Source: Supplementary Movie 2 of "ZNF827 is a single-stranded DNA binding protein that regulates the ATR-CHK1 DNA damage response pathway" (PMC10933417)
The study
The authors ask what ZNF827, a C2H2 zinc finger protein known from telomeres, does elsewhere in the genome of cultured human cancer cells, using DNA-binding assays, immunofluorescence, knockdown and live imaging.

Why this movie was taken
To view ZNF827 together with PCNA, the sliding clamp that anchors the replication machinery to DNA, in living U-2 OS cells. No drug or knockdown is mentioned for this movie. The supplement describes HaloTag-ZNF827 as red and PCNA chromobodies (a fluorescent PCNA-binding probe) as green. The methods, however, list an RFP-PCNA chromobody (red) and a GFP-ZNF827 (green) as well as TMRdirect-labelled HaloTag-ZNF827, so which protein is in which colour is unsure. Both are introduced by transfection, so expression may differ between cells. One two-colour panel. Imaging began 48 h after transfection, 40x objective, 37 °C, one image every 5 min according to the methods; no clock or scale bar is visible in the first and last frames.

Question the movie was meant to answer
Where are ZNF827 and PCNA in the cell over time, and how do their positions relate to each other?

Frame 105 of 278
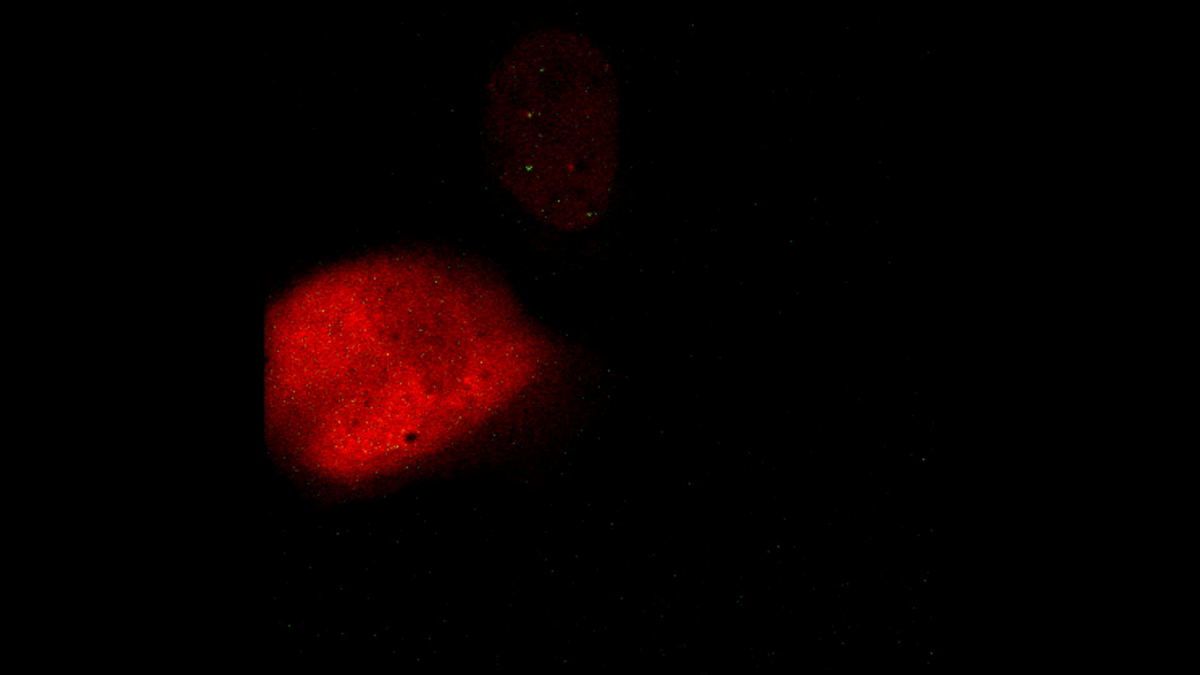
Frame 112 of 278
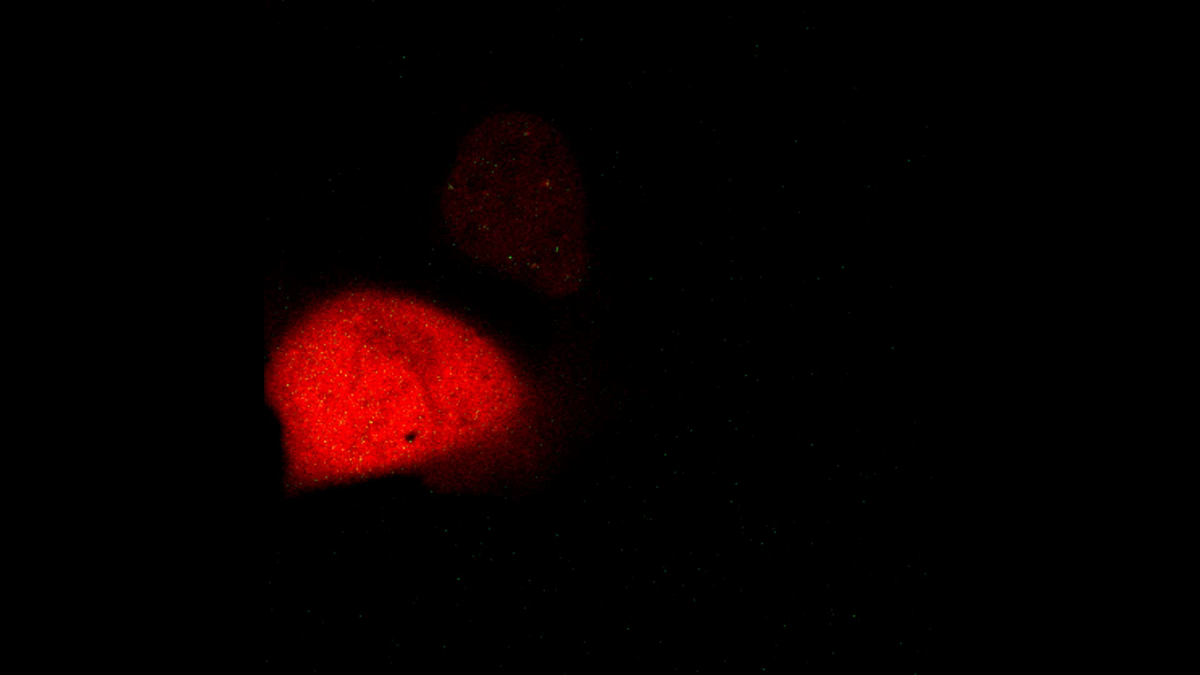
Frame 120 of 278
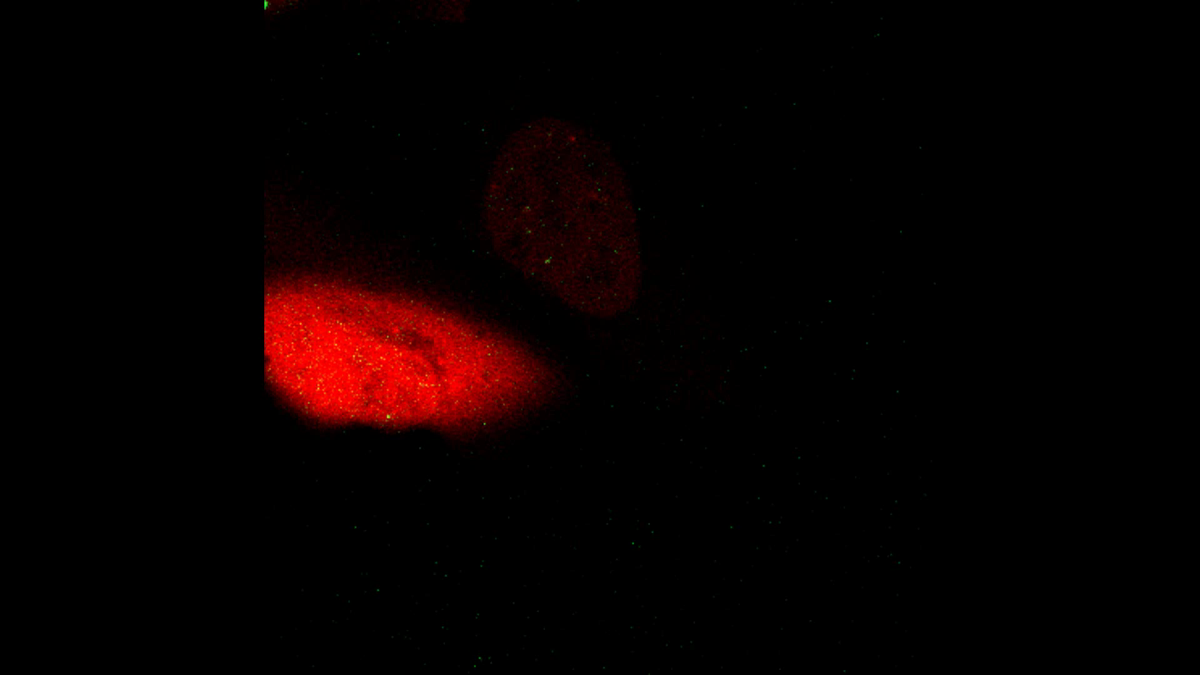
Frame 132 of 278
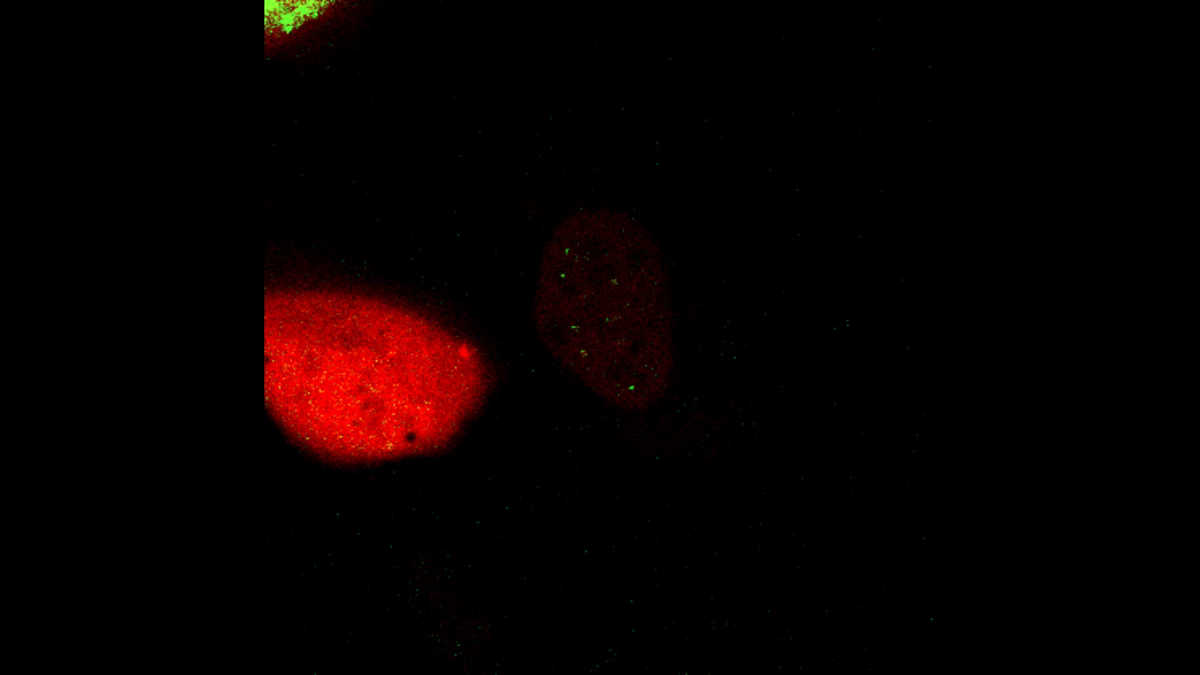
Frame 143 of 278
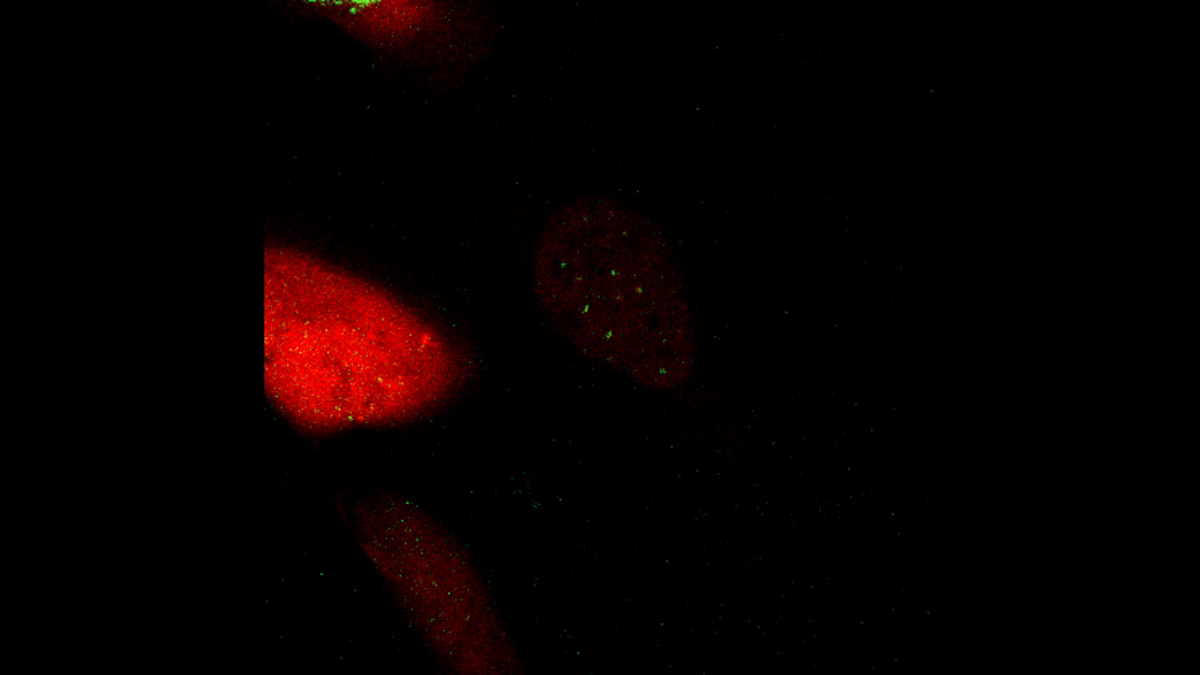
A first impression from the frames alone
About 13 hours without obvious replication forks, then a prompt division. Seen: replication foci are essentially gone by about frame 105, but the boundary is lost only near frame 267 and a cleft forms about 35-40 minutes later. Mitosis itself is not obviously slow, so the delay lies before entry. The last small PCNA foci clear shortly before the boundary is lost. Established: in other human lines G2 usually lasts a few hours. Inference: a checkpoint, perhaps tied to the sites carrying ZNF827 and PCNA, may hold the cell until they resolve. Transfection, ZNF827 overexpression or light dose could also delay it.

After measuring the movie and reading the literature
One cell waited thirteen hours before dividing
One human cancer cell finished its visible DNA-copying pattern and then took about 13 hours, instead of a usual 4, to enter division; small spots holding both PCNA and ZNF827 came and went during the wait, but a cell in the companion movie began dividing with ZNF827 spots still present, so the spots are not shown to cause the delay.

The tests that would show cause are missing: no checkpoint inhibitor, no PCNA-probe-only cell, no low-light run and no telomere marker. The one test available of a general rule that ZNF827 foci must clear before mitosis went against it: in Movie 1, 13 paired ZNF827/RPA foci remain at f98 and 5 at f99, and the nucleus has broken down at f100 (0 of 1 cell). RPA is not PCNA, so a PCNA-specific rule survives untested.

What is seen is one cell. Its red PCNA pattern passes from many fine foci to a few large late ones, and the last large focus goes at about f104-106. The nuclear boundary is lost at f266-267 and a cleft appears at f272-273. At the stated 5 minutes per frame that is about 13.4 hours, then about 30 minutes. The final lobes are unequal and still joined, so completed division is not claimed. In published U2OS imaging, G2 averages within 3.4-4.0 h and mitosis is about half an hour; the wait is long and the clock plausible.

The wait was not free of PCNA foci. ZNF827 dots with PCNA rise from 2 per frame after S to 8-10 at f161-240, against 0.1-0.7 when rotated, and isolated green debris argues against bleed-through. They fall before mitosis, but unevenly: none at f246-248, five at f249, none by f262-265. They also became common at least two hours after S ended, so they do not explain why the delay began.

My first version leaned on a neighbour as an on-time control. Further measurement weakens it. Its mitosis was not seen, its presumed daughters differ about fourfold in green signal, and it carries about a third of the green signal of the long cell. Its apparent 4-4.7 h G2 is an inference, and its lack of dots may be low expression.

The nearest work opened shows persistent G2 synthesis delaying mitosis through ATR in drug-treated U2OS cells (PMC9226383). RPA-marked telomere lesions are known to be inherited through mitosis in this line (PMC8219667). Little is left as new: one undrugged cell with a long gap and live ZNF827/PCNA pairs.

Figs 1-5 and the supplement's text show no such timing; the paper's cell-cycle data concern ZNF827 depletion. Verdict: a real long interval in one stressed, transfected cell, G2 by inference; cause unknown, with light, transfection, overexpression and unfinished replication all open.

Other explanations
(a) Foci hold the cell (ATR-type) until resolved: about 10%. For: order of events in 1 cell; precedent for G2 synthesis delaying mitosis; paper's ZNF827 pull-down of ATR/ATRIP. Against: Movie 1 (0 of 1), late onset of foci, count dip and return at f246-252, one cell.
(b) Phototoxicity, transfection or overexpression is the root cause, foci incidental: about 45%, overlapping the best explanation. For: no control; a neighbour contracts and blebs at f258-278. Against: only the inferred timing of the lower nucleus, which is weak.
(c) Tail of the normal G2 distribution: about 15%. G2 is very variable; 13 h is far from the mean, and I did not find the published maximum.
(d) S had not truly ended; sparse forks continued or were clipped: about 15-20%. PCNA foci are present in most of the gap and DNA synthesis was not measured.
(e) Wrong frame interval: about 5%. Mitosis and S lengths fit about 5 min.
(f) Foci are ALT telomeres: about 50%, compatible with any of these; no telomere marker.

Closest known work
Nearest: PMC9226383 (opened at passages): in U2OS under mild aphidicolin, DNA synthesis persists through G2 and an ATR block to mitosis is relieved by its completion. Same: late foci, delayed entry. Differs: drug, EdU populations. What is left as new: one undrugged, ZNF827-expressing cell with a 13 h gap and live ZNF827/PCNA pairs; no new mechanism.
PMC6039720 (opened): replication restrains PLK1/CDK1 until PCNA foci resolve at S/G2; here foci return after that point.
PMC6423720 (opened): phase lengths by PCNA imaging, the norm used here.
PMC8219667 (opened): RPA lesions at ALT telomeres inherited into G1 in U-2 OS; fits Movie 1 and argues against an absolute block.
PMC5406014 (abstract only): RAD18-PCNA and Pol eta at ALT telomeres.

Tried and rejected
Duplicates or splices: none. Bleed-through: unlikely. Chance overlap: rejected for the gap by rotation. Cell swap: rejected by tracking. In-field short-G2 control: tried; mitosis not visible in averaged, brightened frames, presumed daughters unequal in green, and expression lower, so it is not a valid control for foci. Clean focus clearance before mitosis: not clean, because pairs reach 0 at f246-248 and then return. Published U2OS maximum G2: not found. No ZNF827-linked G2 delay found in open titles and abstracts.

